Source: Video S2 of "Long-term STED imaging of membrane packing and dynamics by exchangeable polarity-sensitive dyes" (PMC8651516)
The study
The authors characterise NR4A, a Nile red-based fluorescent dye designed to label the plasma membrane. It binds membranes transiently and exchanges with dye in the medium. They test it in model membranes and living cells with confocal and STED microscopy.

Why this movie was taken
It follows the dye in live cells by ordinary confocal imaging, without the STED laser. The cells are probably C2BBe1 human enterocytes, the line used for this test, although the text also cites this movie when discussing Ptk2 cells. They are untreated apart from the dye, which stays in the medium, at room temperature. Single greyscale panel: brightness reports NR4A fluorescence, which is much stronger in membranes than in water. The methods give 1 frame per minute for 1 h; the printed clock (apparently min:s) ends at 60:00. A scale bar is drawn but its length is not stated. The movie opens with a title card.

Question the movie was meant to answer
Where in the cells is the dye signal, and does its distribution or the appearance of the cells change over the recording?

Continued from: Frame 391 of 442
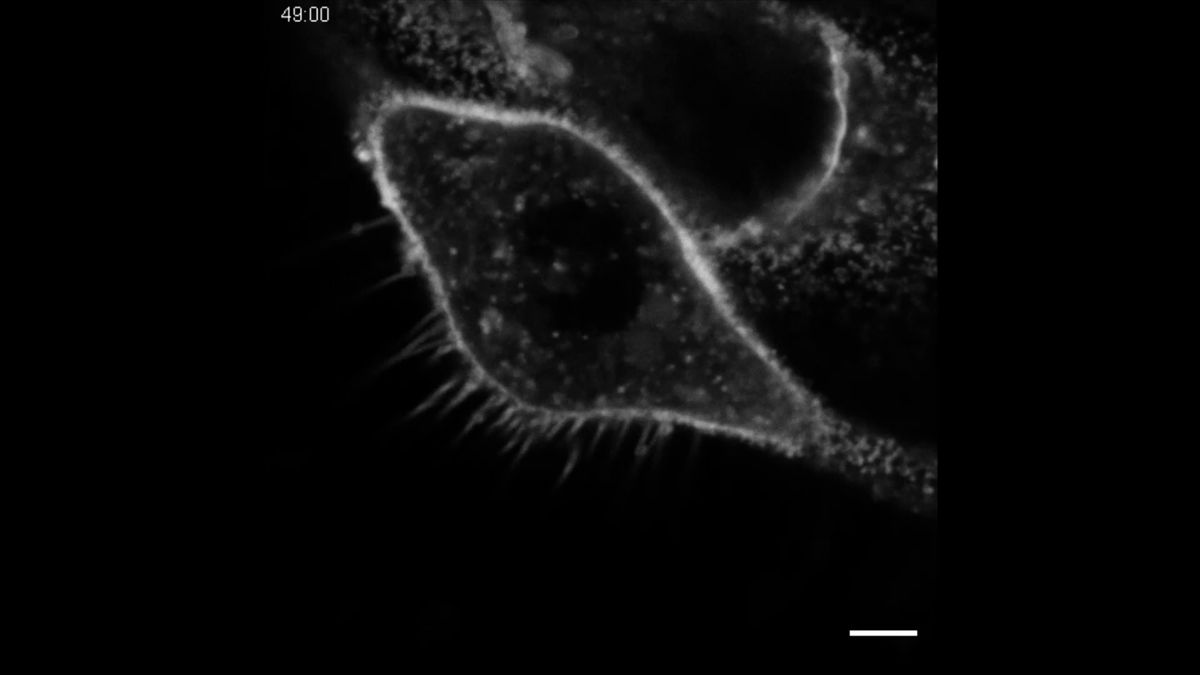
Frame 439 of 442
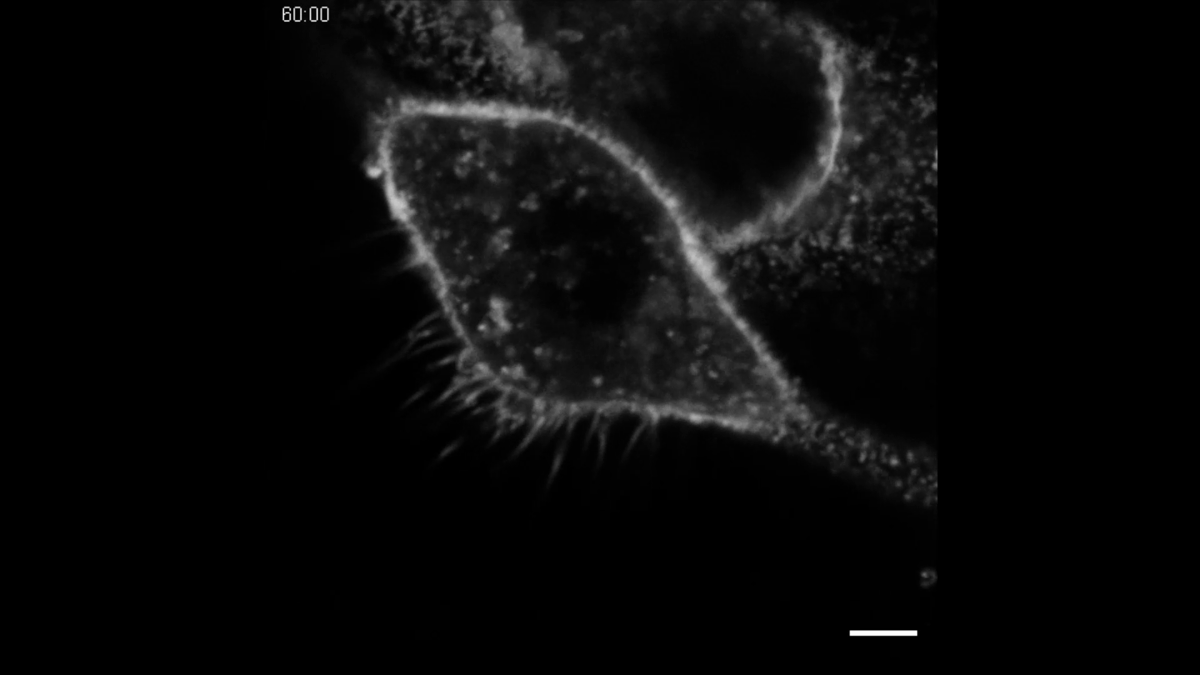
The cell keeps accumulating endocytosed NR4A, part of it now in larger groups of compartments. The ring-like cluster near the free margin brightens from about 54:00 and by 56:00 is a compact body about 2–2.5 µm across, then loosens into an irregular chain; smaller clusters form toward the blunt end and beside the nucleus. The small puncta do not clearly become fewer, so the clusters may gather only some of them, or receive newly internalised dye. Endosomes are probably docking or fusing, perhaps maturing toward late endosomes or lysosomes, but without a marker their identity is a guess. The two smooth patches beside the nucleus brighten only slightly and no nuclear envelope appears, so leakage across internal membranes looks minor but is not excluded.

The blunt and tapered ends draw in by roughly another 1 µm. From 58:00 to 60:00 the free margin nearest the densest fibres breaks into small loops and folds, probably slack membrane thrown up as the edge retracts, though a focus shift may contribute.

After an hour the plasma membrane still carries most NR4A at an unchanged brightness, while the cytoplasm has risen from about a tenth to nearly a third of the rim's signal. The cell has changed shape without rounding up, but lacking a dye-free control, the movie cannot say whether dye, light or cooling caused the retraction.

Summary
The cell keeps a dye-labelled plasma membrane while it takes a small share of that membrane inward, withdraws its free edge and shifts toward its neighbour. NR4A binds membrane briefly and exchanges with the medium, with minimal penetration in other work (PMC13714808), which would account for the rim keeping the same brightness for an hour. At 00:00 the dye outlines the cell and its probable microvilli, and the interior is almost dark. The cytoplasm brightens from the first minute, from about 10% of the rim's signal to about 30% at 60:00. Its faint grain becomes puncta by 12:00–19:00, densest beside the nucleus, which fits endocytosis. The nuclear group loosens by 36:00, and larger clusters join the puncta after about 49:00, while the nucleus stays dark with no lit envelope.

From about 14:00 the free margin trails spikes, probably retraction fibres, which reach about 6 µm by 49:00. The blunt end withdraws about 4 µm and the free margin 3–7 µm, most toward the tail, and the edge breaks into loops by 60:00. The border facing the neighbour advances steadily, about 3–4 µm where it moves most. The cell's cross-section in the plane shrinks by about a quarter, from roughly 610 to 450 µm², and the nuclear section shrinks too. Field drift is under 1 µm and the neighbouring surface stays sharp, so the shape change is largely real, although a rising cell or a changing focus may contribute.

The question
The movie answers the location part clearly for this cell and the cause of the changes not at all, so overall partly. NR4A stays mostly at the plasma membrane from 00:00 to 60:00. Its distribution does change: an almost dark interior at 00:00 contains puncta by 19:00, more of them by 36:00 and larger clusters by 60:00, and the cytoplasmic signal roughly triples, so internalisation is limited but real. The visible cytoplasm of the neighbour brightens similarly. The cell's appearance changes too, through retraction, a shift toward the neighbour, fibres and local bulges, without rounding up or widespread blebbing. In the companion movie of the non-exchanging dye NR12A, intracellular puncta also build up over an hour, while a cell packed between neighbours keeps its outline; one cell in a different setting cannot say whether NR4A matters. One main cell, no endosomal marker and no dye-free control leave the uptake route unproven and any effect of dye, light or cooling unresolved.

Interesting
First, the cell withdraws from its open side while its opposite border advances, and the two cells' rims almost touch from about 36:00, when the advance begins to slow. This could be contractility, lost adhesion or slow migration; in other cells, partial loss of adhesion is enough to trigger actomyosin-driven rounding that leaves retraction fibres (PMC10165398). I am confident of the shape change but not the cause. Dye-free and unilluminated controls at 37 °C, z-stacks and myosin or ROCK inhibition would test it.

Second, larger clusters form among persisting small puncta, with a compact body 2–2.5 µm across near the free margin at 56:00. Endosomes may be fusing or grouping, perhaps because cooling slows their onward traffic. I am moderately sure of the clustering and unsure of identity. Rab5, Rab7 and LAMP1 markers, dynamin inhibition and faster imaging would help.

Third, loops grow from the blunt end at about 22:00–28:00 and draw back by 36:00, leaving a small round bulge, while a separate lobed cluster lies just outside this end from 14:00 to 20:00. The loops suggest slack membrane or local cortex detachment, and the cluster may be shed vesicles or a bleb cut through its tip. I am fairly unsure, since focus changes too. Actin and ezrin reporters in z-stacks would show whether cortex reassembles beneath the loops and whether the cluster is still attached.

